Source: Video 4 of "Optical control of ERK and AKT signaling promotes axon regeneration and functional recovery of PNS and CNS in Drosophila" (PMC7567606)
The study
The authors use light-controlled proteins to switch on single signalling pathways, first in cultured mammalian cells and then in neurons of Drosophila larvae, and test what ERK and AKT signalling do after nerve injury.

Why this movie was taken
It is part of the cell-culture testing of optoAKT, the light-controlled AKT tool. Living BHK21 cells (a hamster kidney line) carry the two parts of optoAKT, CIBN-CaaX (no fluorescent tag listed) and CRY2-mCh-AKT, together with FOXO3 fused to green fluorescent protein. CRY2 and CIBN are a blue-light-sensitive protein pair. Top panel, red: CRY2-mCh-AKT (labelled CRY2PHR-mCh-AKT). Bottom panel, green: FOXO3-GFP, a transcription factor regulated by AKT, used as the pathway readout. Both panels show the same field. Blue and green light (200 ms exposures) were given every 1 min; the blue light also stimulates the tool. The printed clock runs from 0 to 51 min. Scale bar 10 µm. The microscope used for this movie is not stated.

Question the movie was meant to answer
Does the distribution of either protein within the cell change during repeated light exposure, and if so, where and when?

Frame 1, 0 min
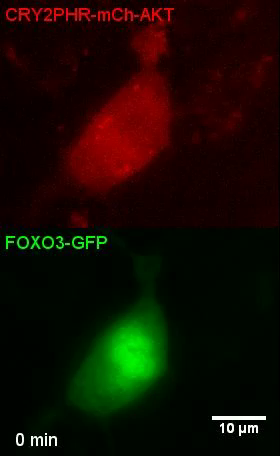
This BHK21 cell carries a light-operated switch for AKT. The CaaX tail should anchor CIBN at the inner face of the plasma membrane, while CRY2-mCh-AKT floats free. In other work, blue light makes CRY2 bind CIBN within seconds and the pair separates over minutes in darkness, so a pulse each minute should keep AKT at the membrane. There PDK1 and mTORC2 can phosphorylate and activate it. Active AKT normally phosphorylates FOXO3, which then binds 14-3-3 proteins, leaves the nucleus and is held in the cytoplasm, away from its target genes. The experiment asks whether recruiting AKT alone is enough to drive that step.

At 0 min the cell looks like a low-AKT state. FOXO3-GFP is concentrated in the nucleus, with a weaker pool in the cytoplasm, so import is outpacing export; darker patches within the nucleus are probably nucleoli. CRY2-mCh-AKT is spread through the cell body and its process, with a few small puncta and no clear rim at the cell edge, as expected if most of it is still unbound. The blue light that images GFP also triggers the tool, so this frame is effectively the first stimulus, and FOXO3 has not had time to respond.

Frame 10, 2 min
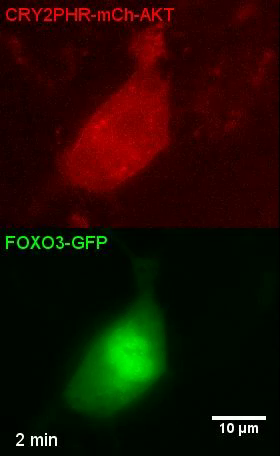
CRY2-mCh-AKT is probably beginning to move to the plasma membrane, while FOXO3 has not clearly responded. By 1 min the soft border of the AKT signal has sharpened along the cell edge. By 2 min a faint, broken rim follows part of the margin beside the broad end of the cell, as expected if CRY2 is binding CIBN there. The evidence is still weak: most AKT signal remains across the cell body, and a small focus change could also sharpen the edge. The AKT signal is slightly weaker over the nucleus than in the cytoplasm beside it, but it was so at 0 min, so this does not show the free pool draining.

FOXO3-GFP stays concentrated in the nucleus. Its nuclear contrast falls only slightly, too little to separate from a small shift of the cell or focus. A lag is expected, because recruited AKT must be phosphorylated, reach FOXO3 and modify it, and the nucleus must then export it. In muscle cells carrying a similar CRY2-Akt tool, AKT phosphorylation took more than 12 light pulses to level off (PMC4589684).

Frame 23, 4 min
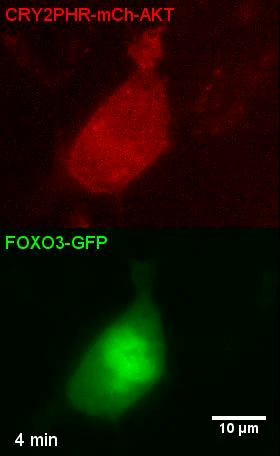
CRY2-mCh-AKT is probably still accumulating at the plasma membrane, but slowly or only in part. At 3 min the rim is still faint and patchy: it is weaker along the margin beside the nucleus but not lost around the rest of the edge. By 4 min a thin line of AKT signal outlines the broad end of the cell, where the margin is now crisper. Most AKT signal still fills the cell body, either as unbound protein or as membrane above and below the focal plane. Because focus shifts between time points and a sharper plane favours a visible line, a rim that persists would be the stronger test.

FOXO3-GFP remains mainly nuclear, so export has not overtaken import. At 4 min the nuclear signal has a softer, broader border and the cytoplasm looks marginally brighter. That could be the first FOXO3 leaving after phosphorylation, but a focus change would also blur the nuclear edge, and the nucleus has not clearly lost signal.

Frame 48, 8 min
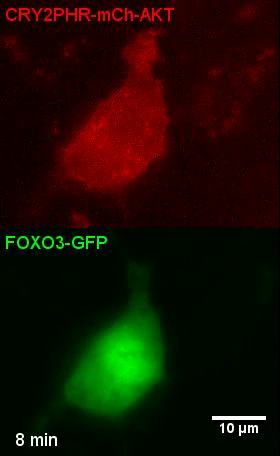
FOXO3-GFP is now probably leaving the nucleus, so export has begun to overtake import. From 5 to 8 min the cytoplasm brightens progressively, most clearly at the broad end of the cell, and the boundary between nucleus and cytoplasm loses contrast. The nucleus remains the brightest compartment, so the shift is partial. Drifting focus could blur that boundary too, but the gain in cytoplasm builds over several minutes rather than flickering. This timing fits active AKT phosphorylating FOXO3, with 14-3-3 binding then blocking its return, although neither step is visible here.

CRY2-mCh-AKT keeps its thin line along the broad end from 5 to 7 min, so some AKT stays at the membrane as FOXO3 starts to move. By 8 min the line fades and the signal becomes grainy across the cell body with a more uneven edge. The whole border softens at the same time, so a different focal plane explains this better than AKT letting go. If FOXO3 is responding to the tool, a modest membrane-bound fraction of AKT may be enough, because one active kinase can modify many FOXO3 molecules.

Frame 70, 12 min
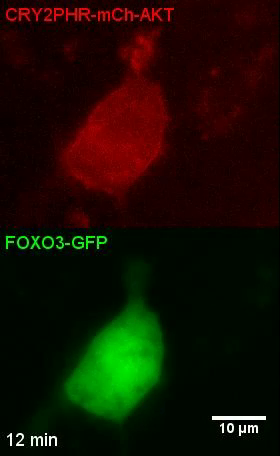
FOXO3-GFP export is now clearly outrunning import, so much of the nuclear pool has moved into the cytoplasm. The cytoplasm keeps brightening through 11 and 12 min, especially at the broad end, while the nucleus dims slightly and is only modestly brighter than its surroundings. Focus drifts at 10 min, but at 11 and 12 min the cell edge is crisp and small FOXO3-poor spots, probably organelles or vesicles, are resolved in the cytoplasm. Blur therefore cannot explain the lost contrast, which strengthens the export reading from 8 min. FOXO3 still in the nucleus suggests shuttling that has not yet settled at a new balance.

CRY2-mCh-AKT again outlines the cell body with a thin rim at 11 and 12 min, once the edge is sharp. That fits a membrane-bound fraction whose visibility depends on focus, so the rim's earlier fading need not mean AKT had let go. Much AKT signal still fills the cell body.

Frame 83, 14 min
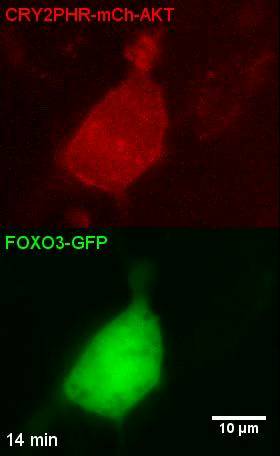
FOXO3-GFP continues to shift toward the cytoplasm, so export still exceeds import and the balance has not yet settled. At 13 and 14 min the cytoplasm at the broad end brightens further and nearly matches the nuclear region, whose border on that side is now hard to trace. The FOXO3-poor spots near the cell edge stay sharp, so this loss of contrast is not just blur. The centre of the cell remains brightest and does not clearly dim further. It probably combines remaining nuclear FOXO3 with cytoplasm above and below the nucleus, where the cell is thickest, so its brightness is a poor measure of how much FOXO3 is still inside.

CRY2-mCh-AKT keeps a thin, broken rim, clearest along the broad end, but shows no obvious further recruitment. A few brighter spots stand out in the cell body at 14 min. They could be light-induced CRY2 clusters, known from other work, or AKT on vesicles or membrane folds; one time point cannot tell.

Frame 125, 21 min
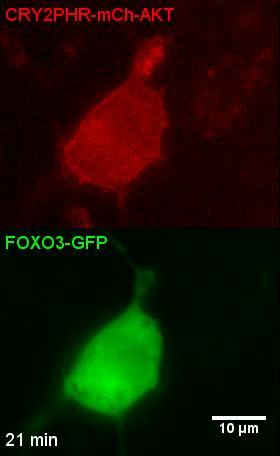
FOXO3-GFP has now reversed its distribution: the nucleus holds less signal than the cytoplasm around it, so export has outpaced import long enough to empty much of the nuclear pool. From 14 to 17 min the nuclear side of the cell fades only gradually and the brightest region shifts toward the broad end. By 18 and 19 min a dimmer area emerges, and at 21 min it is an oval with a traceable border, ringed by brighter cytoplasm. Bleaching alone would not invert the contrast. Some of the oval's signal probably comes from cytoplasm above and below it. The bright centre at 14 min was therefore probably more cytoplasm beside the nucleus, and less nuclear FOXO3, than I suggested.

CRY2-mCh-AKT keeps its thin rim, now fairly continuous around much of the cell, which supports sustained membrane binding. The bright spots from 14 min fade by 18 to 21 min, so they give little support for stable clusters. Small points project from the margin beside the nucleus by 21 min; whether AKT drives them is unclear.

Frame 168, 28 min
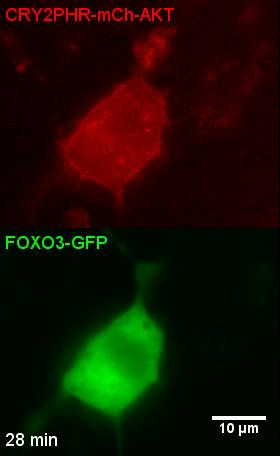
FOXO3-GFP export keeps exceeding import, so the nucleus continues to empty, though the change is slowing. From 21 to 25 min the nuclear oval darkens against the cytoplasm and its border becomes easy to trace all round; from 27 to 28 min it changes little. The pool is probably nearing a new balance in which phosphorylated FOXO3 is held in the cytoplasm by 14-3-3. The signal left over the nucleus could be shuttling FOXO3 or out-of-focus cytoplasm.

CRY2-mCh-AKT still outlines the cell with a thin rim, so renewed light pulses appear to sustain membrane binding. A few bright puncta now persist: one appears beside the nucleus at 24 min and is still there at 28 min, joined by others by 27 min. That reopens the idea of stable clusters, which I doubted at 21 min. They could be CRY2 oligomers, although the light-sensitive part of CRY2 with mCherry alone clusters little in other cells (PMC5482817), or AKT on internalised membrane; nothing here shows whether they signal. The small marginal points seen at 21 min stay at the same sites to 28 min without growing, so they look like lasting corners or attachments of the cell more than a response that builds with AKT.

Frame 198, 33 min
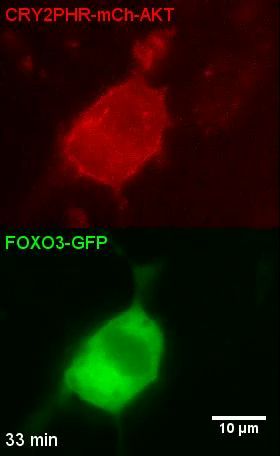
FOXO3-GFP remains mostly cytoplasmic, and the nucleus loses perhaps a little more, so the pool is close to a balance in which export and cytoplasmic retention outweigh import. Between 28 and 30 min the nuclear oval barely changes; from 31 to 33 min it looks slightly darker and its border crisper. Sharper focus could explain part of that, since FOXO3-poor spots in the cytoplasm are also better resolved. The absence of any return to the nucleus suggests that AKT activity is keeping pace with the phosphatases that would normally reset FOXO3.

CRY2-mCh-AKT keeps its grainy rim around the cell body, consistent with membrane binding renewed by each pulse, though much signal still fills the interior. The puncta beside the nucleus now form a pair about 3 µm apart. The lower one, present since 24 min, dims by 33 min but stays in place, while the upper one becomes compact; another sharpens on the opposite side of the nucleus by 32 min. Brightness that changes at fixed positions fits slow structures passing through focus better than clusters forming and dissolving within minutes.

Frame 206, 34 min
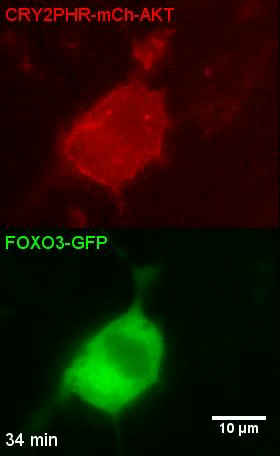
FOXO3-GFP shows no visible redistribution over this minute: the nucleus stays darker than the cytoplasm around it, with no sign of FOXO3 returning. One interval cannot establish a true plateau, but it fits export and cytoplasmic retention continuing to balance or exceed import.

CRY2-mCh-AKT keeps its thin, broken rim, so a membrane-bound fraction probably persists between pulses. The signal over the cell body is slightly dimmer at 34 min, but the rim gains no clear intensity, so this is not evidence of further recruitment; bleaching or a small focus change could account for it. The puncta at opposite edges of the nuclear region hold their positions and look more compact at 34 min. That argues against fast-moving vesicles over this minute and suggests focus explains some of their apparent coming and going. They could still be CRY2 clusters or AKT on slow or tethered membranes.

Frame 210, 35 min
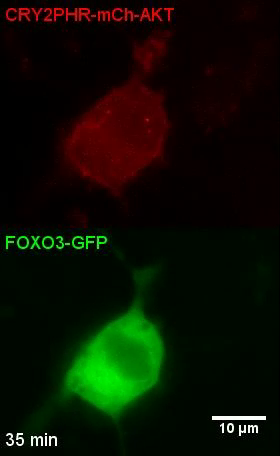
FOXO3-GFP holds its cytoplasmic distribution, with the nucleus still a clear dark oval, so export and retention continue to match or exceed import. FOXO3 shows no return to the nucleus, which fits AKT activity that outlasts the gap between light pulses.

CRY2-mCh-AKT dims sharply across the cell body, the process and the surrounding background together, so a drop in illumination or detection is more likely than loss of the protein or its release from the membrane. A thin, broken rim remains along the broad end and the nuclear side, suggesting that a membrane-bound fraction persists. The AKT signal is also lower over the nucleus than in the adjacent cytoplasm, but much less so than FOXO3. Either some AKT is inside the nucleus or membrane and cytoplasm above and below it add signal, so the movie does not show that AKT is excluded. The puncta at opposite edges of the nuclear region keep their positions, and the brightest stands out more against the dimmer cell body. This supports slow or tethered structures, but cannot separate CRY2 clusters from AKT on internal membranes.

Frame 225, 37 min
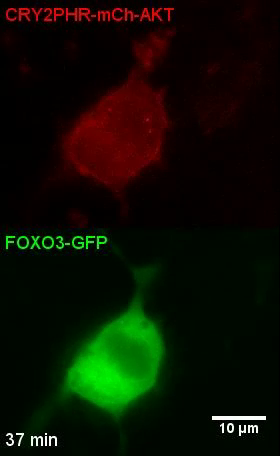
FOXO3-GFP stays out of the nucleus with no visible shift from 35 to 37 min, so export and cytoplasmic retention still offset import. With the nuclear oval dark and its border unchanged, FOXO3 has probably been near its new balance since about 33 min. A steady distribution does not mean the molecules are still, because individual FOXO3 proteins may keep shuttling.

CRY2-mCh-AKT dims again across the whole cell at 36 min, then brightens at 37 min in the cell body and process together. A recovery this broad and quick supports my view that the drop at 35 min came from illumination or detection, not from loss of AKT. The rim remains thin and broken and is no stronger against the cell interior, so AKT shows no clear new recruitment or release. The brightest punctum beside the nucleus holds its place throughout, while the one on the opposite side fades and returns with the overall signal, again favouring slow or tethered structures.

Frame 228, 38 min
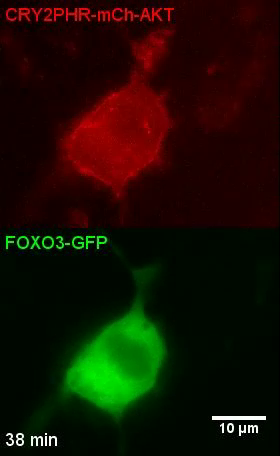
FOXO3-GFP stays in the cytoplasm with no visible shift over this minute. The nucleus remains a dark oval, so export and retention still offset import, and FOXO3 gives no sign that AKT activity has either risen or lapsed.

CRY2-mCh-AKT brightens across the cell body, the process and the empty background together, which again points to illumination or detection and not to new protein or a burst of recruitment. With more signal, the rim can be followed more continuously along the broad end and the nuclear side. This supports a membrane-bound fraction that persisted through the dim frames from 35 to 37 min, although slightly sharper focus may also help. AKT is still weaker over the nucleus than in the neighbouring cytoplasm. The upper of the paired puncta now lies about 1 µm nearer the lower one, which has not moved, so the two almost touch. This looks like a slowly moving body, perhaps a vesicle, approaching a fixed one. The punctum on the opposite side stands out less; the identity of all three remains open.

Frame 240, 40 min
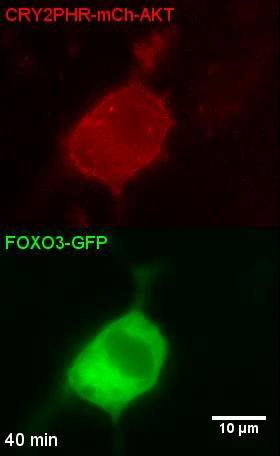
FOXO3-GFP remains held in the cytoplasm, with no sign of return to the nucleus. The nuclear oval looks slightly darker and crisper at 39 and 40 min, but round FOXO3-poor spots, probably vesicles or vacuoles, also come into view at the broad end while the thin process fades. The focal plane has probably moved to a level through the cell body, with less cytoplasm overlying the nucleus, so this is not good evidence of further export.

CRY2-mCh-AKT forms a thinner, more continuous rim at 39 min, as expected if the plasma membrane is now seen more edge-on; this supports a membrane-bound fraction without showing new recruitment. The rim survives the general dimming at 40 min. Only one spot is left beside the nucleus, at the place of the lower punctum that the upper one had nearly reached at 38 min. The two may have merged or come to overlap, or the upper one may have left focus; the change of plane prevents a choice. The punctum on the opposite side sharpens in place.

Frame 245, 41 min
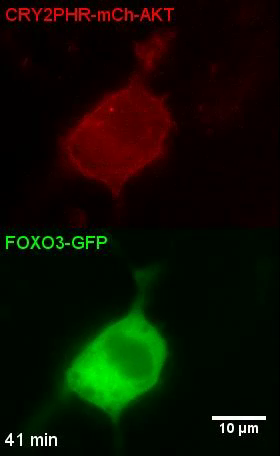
FOXO3-GFP stays in the cytoplasm, with no visible shift between compartments over this minute, so export and retention still offset import. The nucleus remains a dark oval with an unchanged border. The FOXO3-poor spots at the broad end lose their round outlines while the thin process becomes slightly clearer. This fits another small change in focal plane better than vesicles disappearing.

CRY2-mCh-AKT dims across the cell and the background together, so the drop says little about protein amount. Its thin rim survives, and along the nuclear side it stands out better against the dimmer interior. That again supports a membrane-bound fraction, but the focus change prevents reading it as fresh recruitment. The faint spot left by the paired puncta almost vanishes, while the punctum on the opposite side of the nucleus stays compact and in place. This difference fits structures lying at different depths, although the fading one could also be dispersing.

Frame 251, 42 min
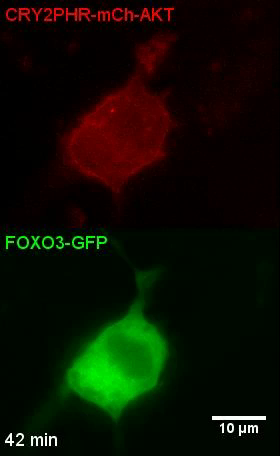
FOXO3-GFP remains in the cytoplasm, so export and retention still offset import. The nuclear oval has a slightly softer border at 42 min, but the thin thread beyond the cell's process also becomes clearer. Together these fit another small focus change, with more cytoplasm over or under the nucleus, better than FOXO3 starting to return.

CRY2-mCh-AKT still marks a thin, broken rim along the broad end, while the rim on the nuclear side stands out less than at 41 min. Without any matching FOXO3 response, this is poor evidence that AKT is letting go of the membrane. The bright punctum stays compact and in place, again favouring a slow or tethered structure. The cell corner below the nucleus, hazy at 40 and 41 min, sharpens into a small point. It is probably a short protrusion or membrane fold coming into focus, and nothing links it to AKT activity.

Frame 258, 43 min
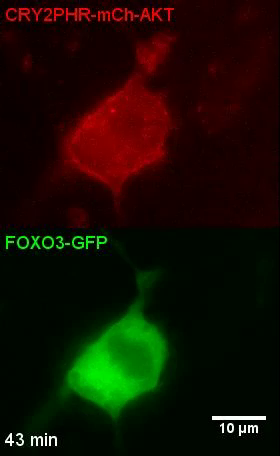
FOXO3-GFP stays in the cytoplasm with no visible shift over this minute, so export and retention still offset import. The nuclear oval keeps its contrast and is no fuller than at 42 min, which supports reading that softer border as focus and not as FOXO3 starting to return.

CRY2-mCh-AKT brightens across the cell, its process and the empty background together, so illumination or detection probably changed, not the amount of protein. With more signal, the rim is easier to follow along the lower margin and the broad end, which fits a persisting membrane-bound fraction without showing new recruitment. AKT is again weaker over the nucleus than in the cytoplasm beside it, but about as much as at 0 min, so this says nothing about recruitment. The bright punctum holds its place but stands out less against the brighter cell body. The small point at the corner below the nucleus is blunter at 43 min, so it was probably a fine protrusion or fold passing through focus, and not a growing response to AKT.

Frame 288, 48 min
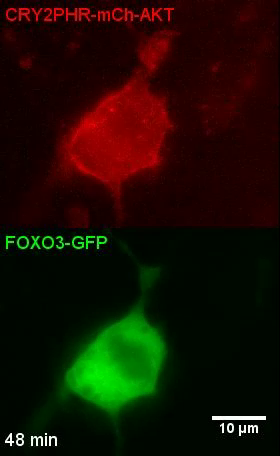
FOXO3-GFP stays mainly in the cytoplasm through 48 min, so export and retention still offset import. The nuclear oval is crisp at 44 and 45 min, then has a softer border and looks slightly fuller from 46 to 48 min. Because small FOXO3-poor spots at the broad end become clearer over the same minutes, a new focal plane with more cytoplasm over or under the nucleus is likelier than FOXO3 returning, though a slight return cannot be excluded.

CRY2-mCh-AKT keeps its rim, which is brightest at 47 and 48 min along the lower margin and broad end. Cell body and background brighten too, so this supports a lasting membrane-bound fraction but not fresh recruitment. The bright punctum keeps its place, as expected for a slow or tethered structure. The short points on the margin beside the nucleus, present at the same two sites since about 21 min, persist with little change in length. They are probably retraction fibres or other lasting attachments carrying AKT-labelled membrane, and their constancy argues against AKT driving new ones.

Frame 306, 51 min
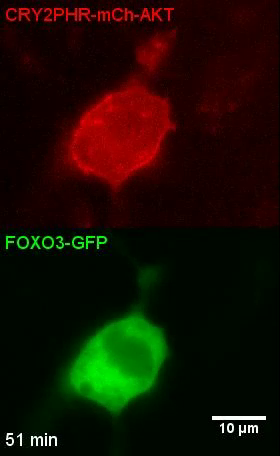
FOXO3-GFP is still held in the cytoplasm at the end of the recording, so export and retention have offset import for about half an hour. At 48 and 49 min the nuclear oval stays soft. By 50 min it is darker and sharply bordered, while the thin processes fade and a round FOXO3-poor spot, probably a vacuole, sharpens at the broad end. This abrupt joint change fits a focal plane higher through the cell body, not a burst of export, and it makes the slight FOXO3 return I left open at 48 min unlikely.

CRY2-mCh-AKT forms a thin, nearly continuous rim at 50 and 51 min, as expected for membrane-bound protein seen edge-on, with much signal still inside. The rounder outline probably reflects the new plane too, although slight retraction is possible. The compact punctum gives way to brighter patches near the same margin, perhaps clusters or AKT on internal membranes. With no dark recovery or light-insensitive control here, the movie cannot itself prove that AKT recruitment drove FOXO3 out.

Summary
OptoAKT is designed to use blue light to pull CRY2-mCh-AKT onto CIBN at the plasma membrane. In other work, AKT is activated there and phosphorylates FOXO3, which 14-3-3 proteins then hold outside the nucleus. At 0 min this BHK21 cell looked like a low-AKT state, with FOXO3-GFP mainly nuclear and AKT spread through the cell without a clear rim. A faint AKT rim appeared from 2 min, came and went with focus, built up to about 17 to 20 min and then stayed much the same, although much AKT signal remained inside. FOXO3 probably began leaving the nucleus at 5 to 8 min. Nuclear and cytoplasmic signals were equal at about 16 to 17 min, and by 21 min the nucleus was dimmer than the cytoplasm. The change slowed after 25 min, and FOXO3 stayed mainly cytoplasmic to 51 min. Export and cytoplasmic retention therefore probably reached a new balance with import, while individual FOXO3 molecules may have kept shuttling.

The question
Yes, both proteins change distribution, but the movie answers more clearly for FOXO3 than for AKT. FOXO3-GFP moves from nucleus to cytoplasm: the nucleus is nearly three times as bright as the broad-end cytoplasm at 0 min, contrast is nearly lost at 14 min, and from about 33 to 51 min the nucleus is a steady dark oval at about 0.6 of the cytoplasm. Bleaching or focus alone would not invert that contrast. CRY2-mCh-AKT gains a rim at the cell edge, absent at 0 min, partial at 14 min and nearly continuous at 51 min. Focus and brightness vary, so its onset and extent are uncertain, but the rim is stronger later even where the edge is equally sharp. In the companion recording of the same tool, pulses every 10 s raised a rim within about a minute, and darkness removed it in 6 to 7 min, so a pulse each minute should sustain binding. With one cell and no dark or light-insensitive control, this movie cannot prove that AKT recruitment caused FOXO3 exit.

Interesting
1. FOXO3 left most of the nucleus although much AKT signal stayed inside the cell. A small membrane-bound fraction may suffice, because one kinase modifies many substrates. Confidence is moderate, since membrane above and below the focal plane adds to the interior signal. Test: measure membrane AKT by TIRF or confocal imaging while varying the light dose, and compare it with FOXO3 exit.

2. FOXO3 showed no convincing return for about 30 min. A similar CRY2-Akt tool lost its activity only over tens of minutes in the dark (PMC4589684), so feedback or phosphatases may not overcome a pulse each minute. I am fairly sure of the persistence, but not of the cause. Test: stop the light, following FOXO3 with a tag imaged outside the blue range, or add an AKT inhibitor.

3. CRY2-mCh-AKT formed compact puncta near the nucleus, one lasting from 24 to about 40 min and another from about 32 to 49 min. A third approached the first and nearly touched it at 38 min, as moving vesicles might. They could be AKT on internal membranes or CRY2 clusters, although the light-sensitive part of CRY2 with mCherry alone clusters little (PMC5482817). Confidence in their identity is low, and a few puncta existed at 0 min. Test: co-image endosome markers and compare CRY2-mCh without AKT.

